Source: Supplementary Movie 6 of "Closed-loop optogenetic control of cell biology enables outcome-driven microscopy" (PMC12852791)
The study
The authors couple live image analysis to optogenetic illumination, so that the microscope measures a cell and adjusts the light on the fly towards a target set by the user. They test this on cell migration and on nucleocytoplasmic transport.

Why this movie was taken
It tests a controller that uses nuclear intensity as its readout, run three times in the same cell. The cell is a human U2OS cell with doxycycline-inducible NLS-mCherry-LEXY, a red fluorescent protein carrying a nuclear import signal and an export signal that blue light uncages. Top: the mCherry image for Runs 1-3, shown in inverted grey (darker means more signal), with the segmented nucleus outlined in purple. Below each: blue-light irradiance (µW/cm²) chosen by the feedback controller. Right: nuclear intensity normalised to the maximum range, one purple shade per run, with the target (setpoint) as a dashed line, stepping through 0.5, 0.8, 0.2 and 0.4 every 15 min. Images were taken every 15 s for 60 min; no scale bar is shown.

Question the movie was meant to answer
How does nuclear intensity compare with the changing target over time, and how do the three runs compare with each other?

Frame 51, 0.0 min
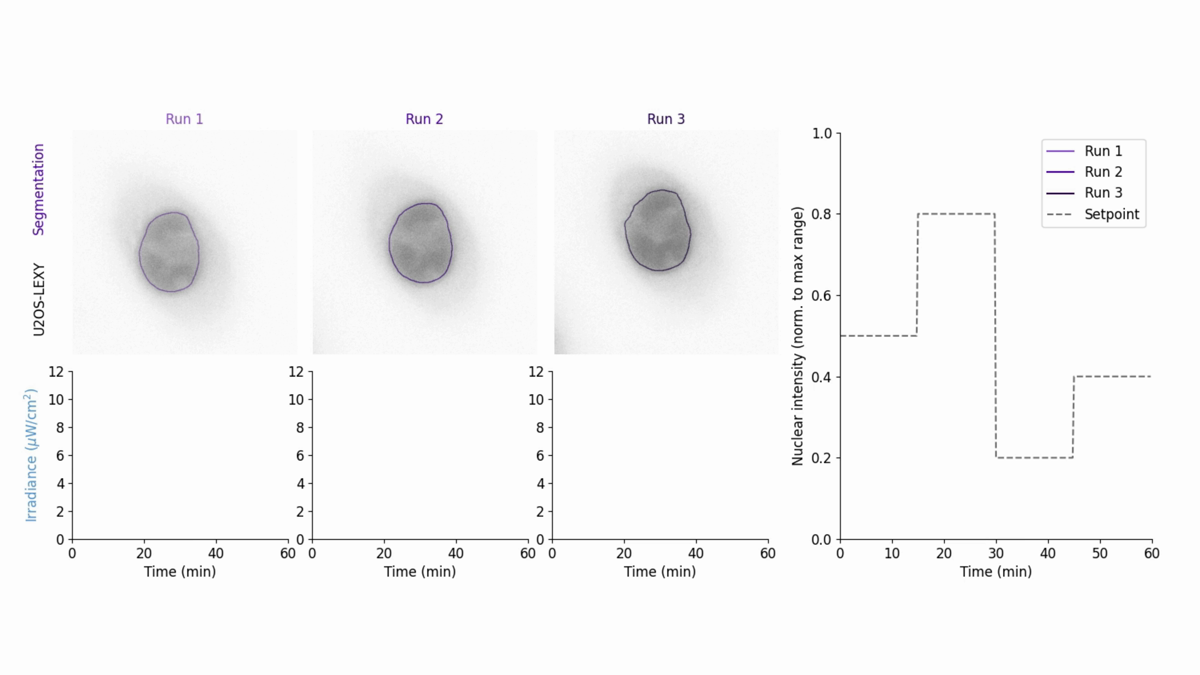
This U2OS cell holds a reporter that shuttles between nucleus and cytoplasm through nuclear pores. Importins carry NLS-mCherry-LEXY inward by its constitutive import signal. From other work, LEXY is an engineered LOV2 domain: in the dark its C-terminal helix hides an export signal, while blue light unfolds the helix so that CRM1 can bind and carry the protein out with RanGTP. Wild-type LOV2 recovers in the dark with a time constant of about a minute (PMC3867380), so import wins again. The reporter, about 45 kDa, can also leak passively through the pores (PMC4748110). Nuclear level is therefore a balance between continuous import, some leak and light-tuned export, with no need for new synthesis or degradation.

The experiment asks whether feedback can hold that balance at intermediate levels and move it both ways. Light can only drive export; any rise must rely on dimming and the cell's own import.

At the start import dominates: in all three runs mCherry is more than twice as dense inside the outlined nucleus as in the nearby cytoplasm. Its uneven patches within the nucleus probably reflect nucleoli or chromatin. No irradiance or intensity has been plotted yet. The nuclear signal steps up from Run 1 to Run 2 to Run 3, by about a tenth each time, and the cytoplasm is also denser in Run 3. The cell has probably accumulated more reporter between runs, which could alter the response.

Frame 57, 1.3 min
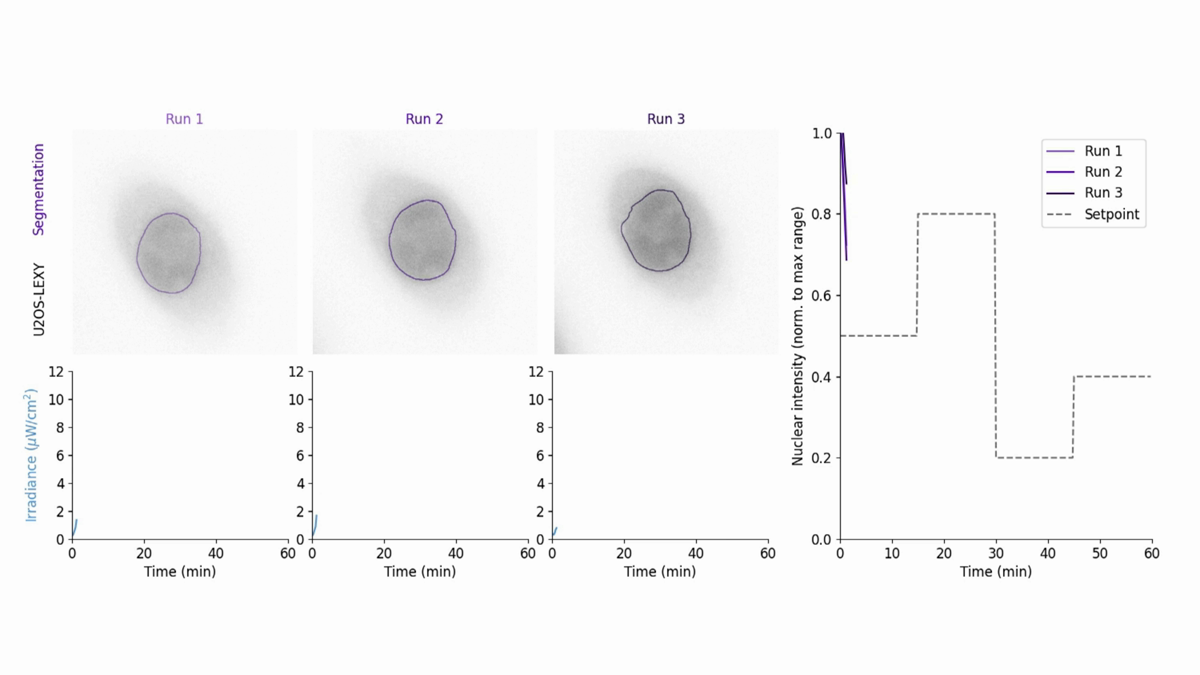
Export has begun to beat import in all three runs: the nuclei pale while the surrounding cytoplasm darkens enough to reveal the cell body. That reciprocal change points to mCherry-LEXY moving out through the pores rather than bleaching or degradation. CRM1 is probably now engaging the uncaged export signals. The nuclear patches also lose contrast, as expected if the mobile pool drains from the regions where it was concentrated.

The visible nuclear traces start above the normalised range and fall to about 0.88 and 0.69, still above the 0.5 target; overlap makes them hard to assign to runs. This takes only about a minute, under dim light: irradiance has climbed to roughly 1.4, 1.7 and 0.8 µW/cm² in Runs 1-3. The light keeps rising even as the error shrinks, suggesting that the controller accumulates past error. Because LOV2 recovery and transport lag behind the light, export could carry the nucleus past its target.

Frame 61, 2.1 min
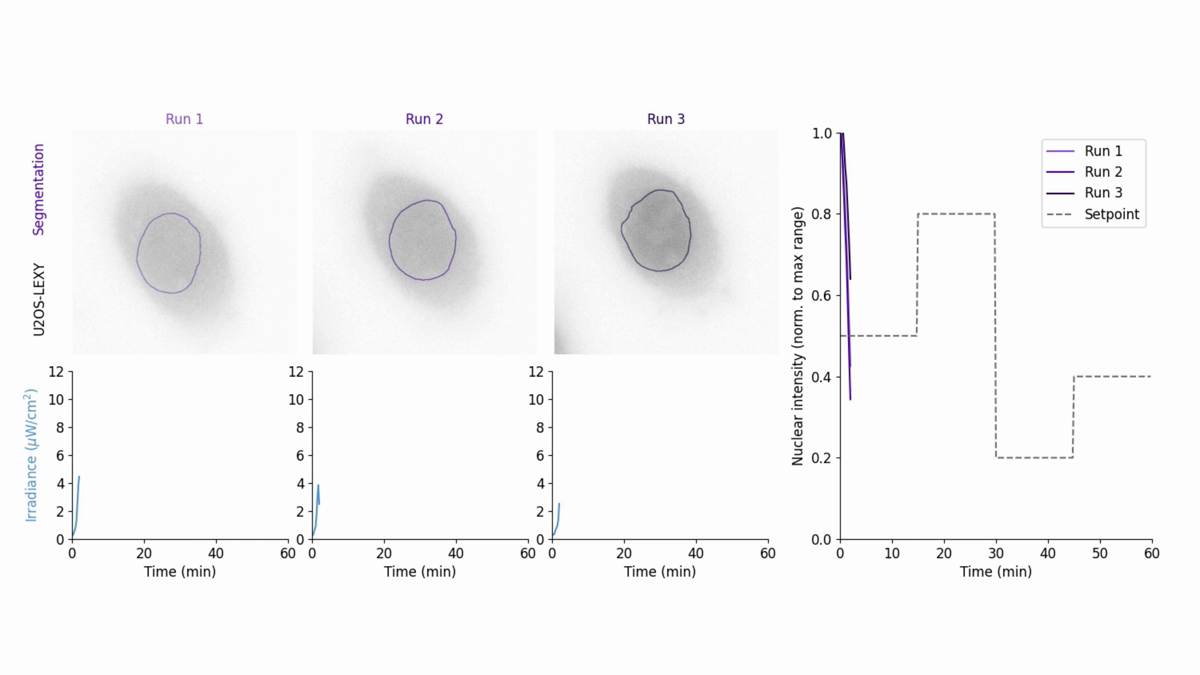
Export has carried the reporter past the first target in Runs 1 and 2, while Run 3 is still draining toward it. The two steeper nuclear traces cross 0.5 at about 1.8 min and keep falling, to roughly 0.43 in Run 1 and 0.34 in Run 2; Run 3 is at 0.64. The nuclei in Runs 1 and 2 are now only about a fifth to a quarter denser than the nearby cytoplasm, from more than twice as dense at the start, whereas Run 3's nucleus is still almost half again as dense and patchy, which supports that assignment.

This is the overshoot anticipated earlier. Run 2's light has just turned down, from about 3.9 to 2.5 µW/cm², but LOV2 already uncaged should keep engaging CRM1 until it refolds, so export will probably outlast the dimming. Run 1's light is still rising, near 4.5, as expected if the correction lags the measured nucleus. Run 3 has received less light so far, now about 2.5, which probably explains its slower export, although a different reporter load could contribute.

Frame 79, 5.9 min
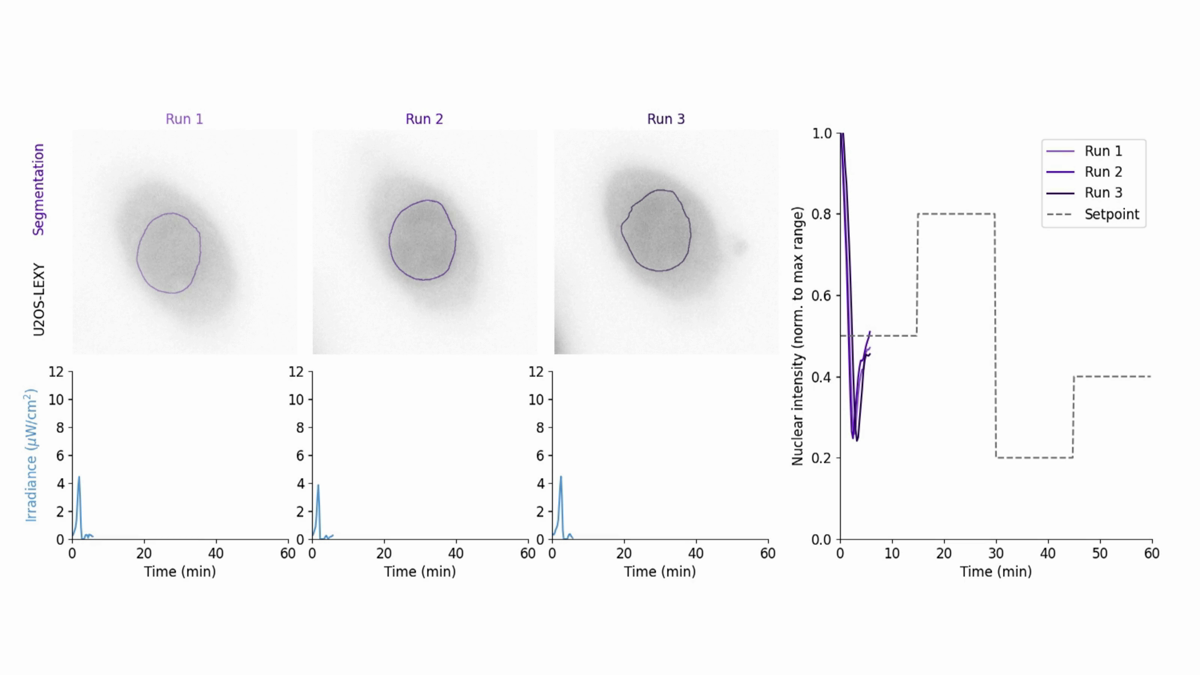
Import has regained the upper hand in all three runs, refilling nuclei that export had drained well below target. As anticipated, export outlasted its need: the nuclear traces bottomed at about 0.24-0.26, near 2.5 min in Runs 1 and 2 and 3.3 min in Run 3. Light fell almost to zero by about 3 min, and mCherry-LEXY then climbed back within a minute or two, probably as LOV2 refolded, hid the export signal and left importins unopposed. Recovery this fast argues against bleaching or degradation, since new mCherry matures too slowly to replace it.

The rise slows after about 4 min as small light pulses, up to roughly 0.4 µW/cm², return, probably restoring just enough CRM1 export to restrain import. Run 2 now appears to be near 0.51, with Runs 1 and 3 near 0.47 and 0.46. Run 3's light peaked at about 4.5, like Run 1's, and its nucleus undershot just as far, so its earlier slowness looks mainly like delayed illumination rather than weaker export.

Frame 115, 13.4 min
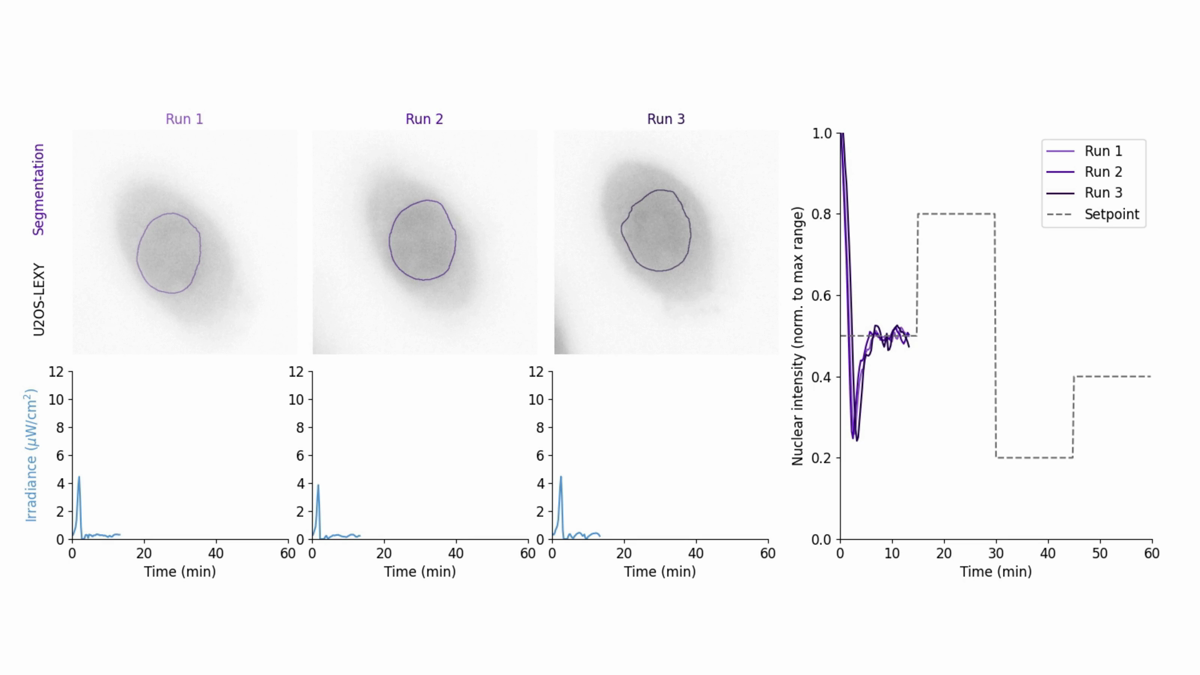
Import and CRM1 export have reached a working balance, holding the nucleus near the 0.5 target in all three runs from about 7 min. Import still keeps the upper hand in this balance: mCherry-LEXY stays roughly 25-50% denser in the nucleus than in the nearby cytoplasm, and this changes little, probably because reporter still crosses the pores both ways at matched rates. What first looked like small light pulses has become a sustained dim input of roughly 0.2-0.4 µW/cm², about a tenth of the initial peak. Such faint light probably keeps only a fraction of LOV2 open, just enough export to offset importins.

Run 3 holds the target less tightly: its nucleus swings between about 0.53 and 0.47, while Runs 1 and 2 mostly stay closer to 0.5. Its light also swings more, rising after the nucleus overfills and falling after it drains, as expected when transport and LOV2 recovery lag the correction. Run 3 is darkest in both compartments, with Run 2 between it and Run 1 in the nucleus, so reporter load probably rises from run to run, yet all settle at the same normalised level.

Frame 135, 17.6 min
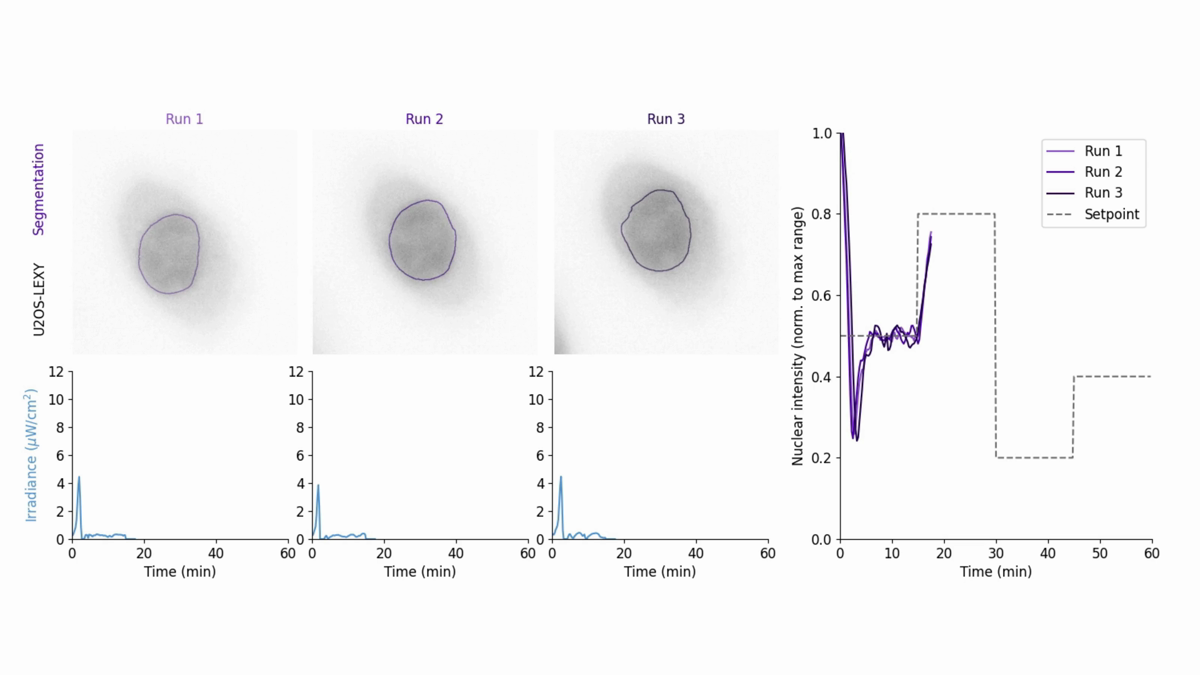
Import is now running almost unopposed, refilling the nucleus toward the new 0.8 target in all three runs. When the target stepped up at 15 min, the already dim light fell essentially to zero, so LOV2 probably refolded and hid the export signal from CRM1. After a brief lag, nuclear mCherry-LEXY climbs from about 0.5 to 0.6 by 16.1 min and 0.73-0.76 by 17.6 min, while the cytoplasm pales. That reciprocal shift again points to transport rather than new synthesis.

The three traces rise almost together, Run 1 perhaps slightly ahead. With the light off, the controller cannot push harder, so the cell's own LOV2 recovery and import set the pace. The shared slope does not show whether importins have spare capacity in Run 3, because each trace is scaled to its own run's range: Run 3's nucleus gains no more signal than the others despite its probably larger reporter load.

Pale patches reappear inside the nuclei as reporter accumulates around them, so they are probably nucleoli or other regions that partly exclude it.

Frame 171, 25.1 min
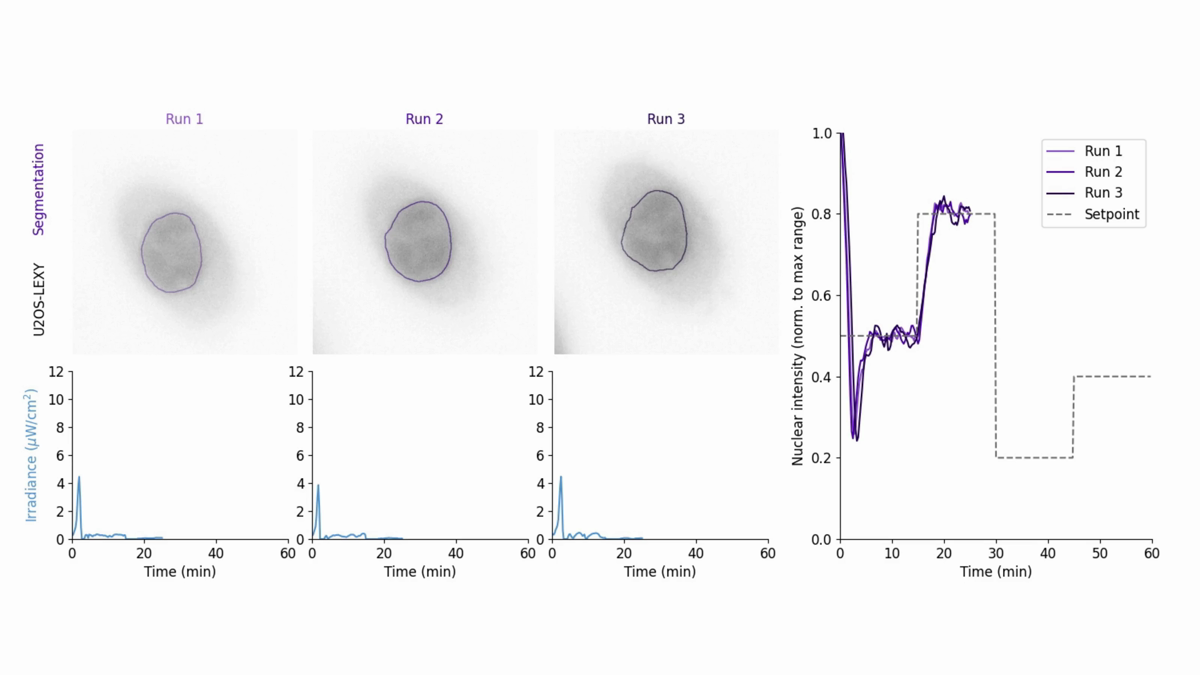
Import has filled the nucleus to the 0.8 target in all three runs, and a trace of CRM1 export now holds it there. The nuclear traces cross 0.8 at about 18-19 min, 3-4 min after the step and last in Run 3, peak near 0.82-0.84 by 20 min, then stay within a few hundredths of target. mCherry-LEXY is nearly twice as dense in the nucleus as in the paler cytoplasm.

The light returns only faintly, to about 0.1 µW/cm² or less, compared with 0.2-0.4 at the 0.5 target. That fits the balance: with more reporter in the nucleus to export and less in the cytoplasm to import, a smaller open fraction of LOV2 should suffice.

This overshoot is far smaller than the first undershoot, probably because import has no accelerator: it slows as the nucleus fills and the cytoplasm empties, whereas the controller could drive export hard with strong light. Run 3 again swings most, from about 0.84 to 0.77 and back near 0.8, but all three runs converge.

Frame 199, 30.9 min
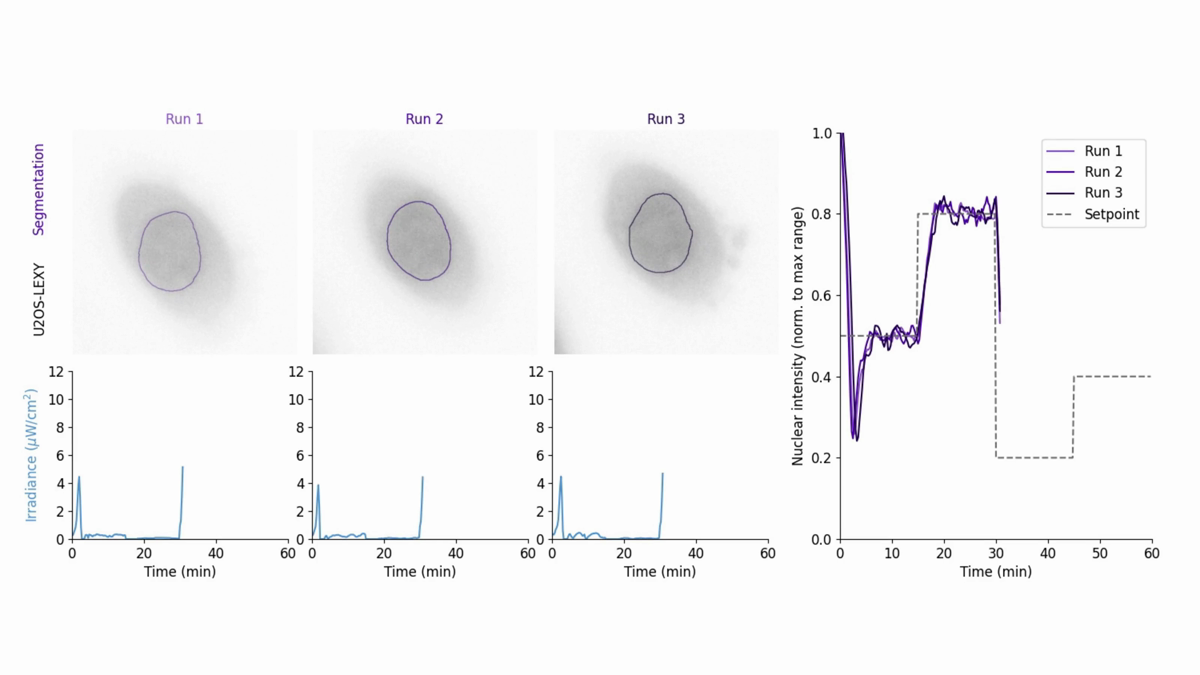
CRM1-driven export has abruptly overtaken import in all three runs, after the balance held near 0.8 until the target fell to 0.2 at 30 min. Within about a minute the nuclear traces drop to roughly 0.53-0.56, while the cytoplasm darkens and the patches inside the nucleus fade. The nucleus is still about 35-45% denser than the nearby cytoplasm, down from nearly double. That is the same redistribution through the pores as at the start, so the export machinery still responds after half an hour of repeated shuttling.

Light has jumped from nearly zero to about 5.2, 4.5 and 4.7 µW/cm² in Runs 1-3, probably opening much of the LOV2 pool at once. Export covers in under a minute most of the range that import needed 3-4 min to refill, which fits strong light driving one direction while only the cell's own import drives the other.

Run 3 no longer lags now that its light rises with the others, supporting delayed illumination as the cause of its slow start. With the light still high, export could again overshoot.

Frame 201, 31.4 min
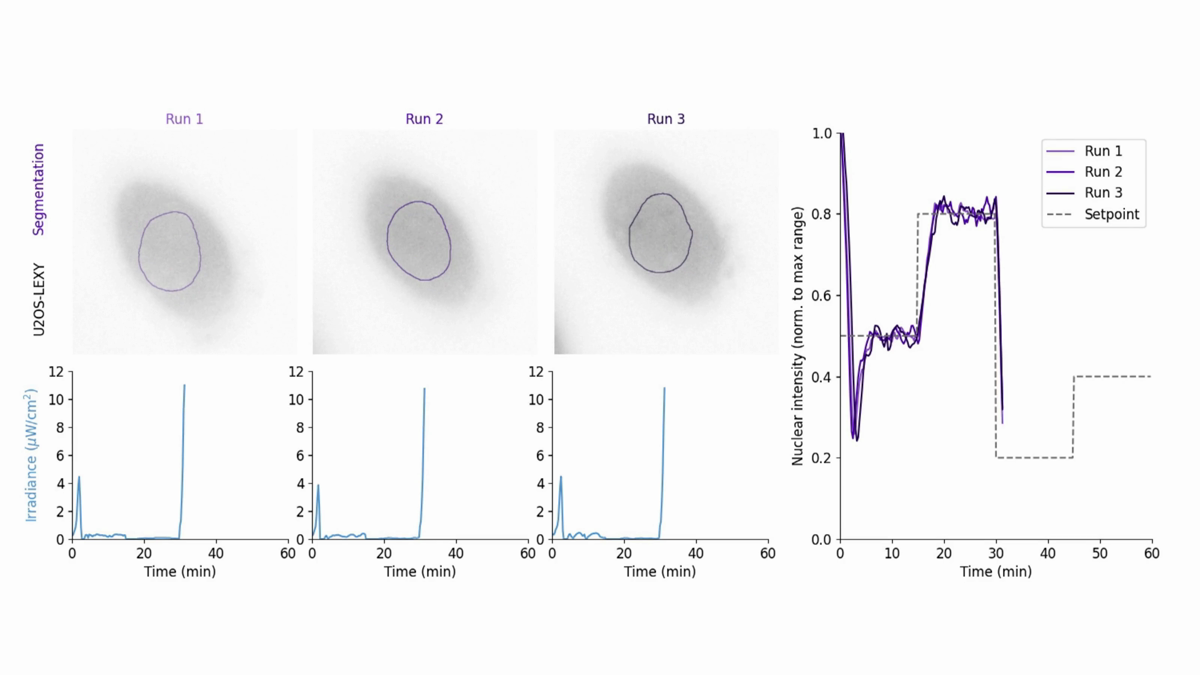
CRM1 export keeps draining the nucleus at nearly full speed in all three runs. The nuclear traces fall from about 0.53-0.56 to 0.28-0.32 in half a minute, still above the 0.2 target. mCherry-LEXY now blends almost evenly across the nuclear border, and the nuclear patches have nearly vanished, as expected if the mobile pool continues to leave through the pores.

Irradiance more than doubles to about 11 µW/cm² in every run, over twice the first peak, yet nuclear level drops by a similar 0.12-0.13 in each 15 s step. More light therefore brings no obvious acceleration. Most LOV2 may already be open, leaving CRM1 binding or pore transit to set the pace, although a shrinking nuclear pool could hide a rising export rate per molecule.

Run 1 appears slightly ahead, and its light climbs less in the last step, but the runs remain close. With open LOV2 slow to refold, overshoot remains likely.

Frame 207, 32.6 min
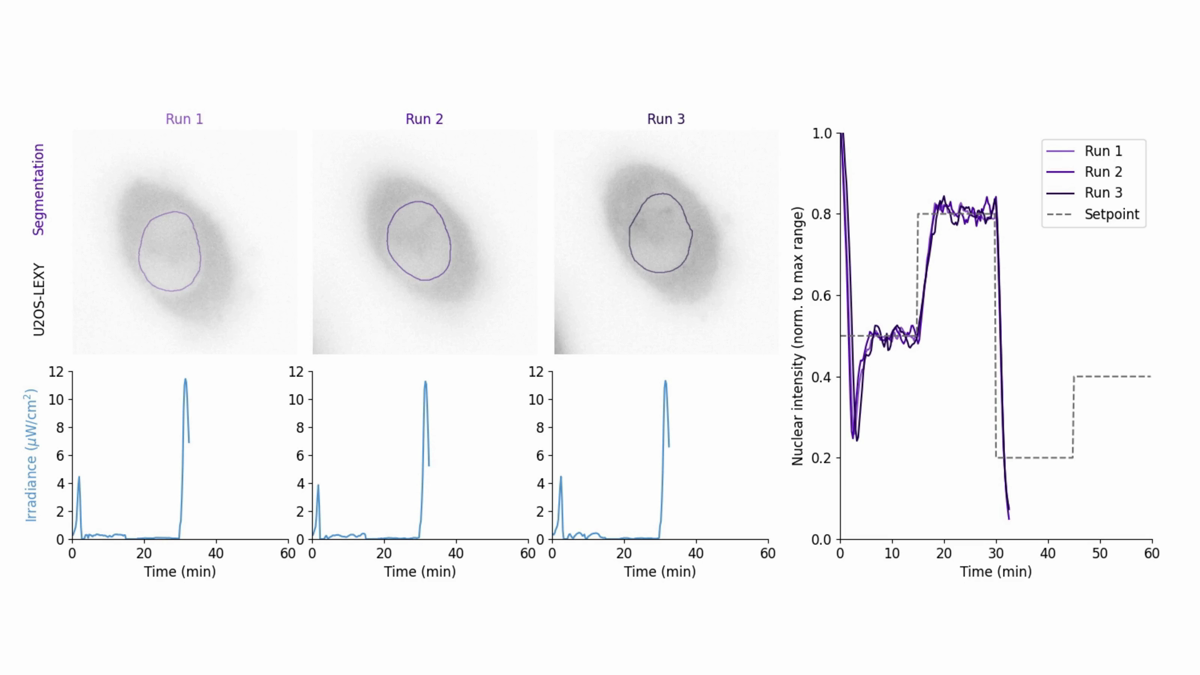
CRM1 export has driven the nucleus past the 0.2 target in all three runs, the overshoot expected from strong light. The traces cross 0.2 at about 31.7 min and reach roughly 0.05-0.075, while the nucleus becomes about 15-30% paler than the surrounding cytoplasm, the reverse of its dark state. The nuclei are not empty: about 45-55% of their starting signal remains, some of it probably from cytoplasm above and below, because zero on this scale marks the bottom of each run's range rather than absence of reporter.

The fall is now slowing, from about 0.1 to 0.02 per 15 s step. The nuclear level is probably nearing the floor where even strong export is matched by importins, and by passive leak, returning reporter from a full cytoplasm; a smaller exportable pool may add to the slowdown.

Irradiance peaked near 11.4 µW/cm² and has dropped to about 6.9, 5.2 and 6.6 in Runs 1-3, still above the first peak, so import has not regained control. The runs remain close. Small darker patches left in the nuclei may be retained reporter or cytoplasm lying over the nucleus.

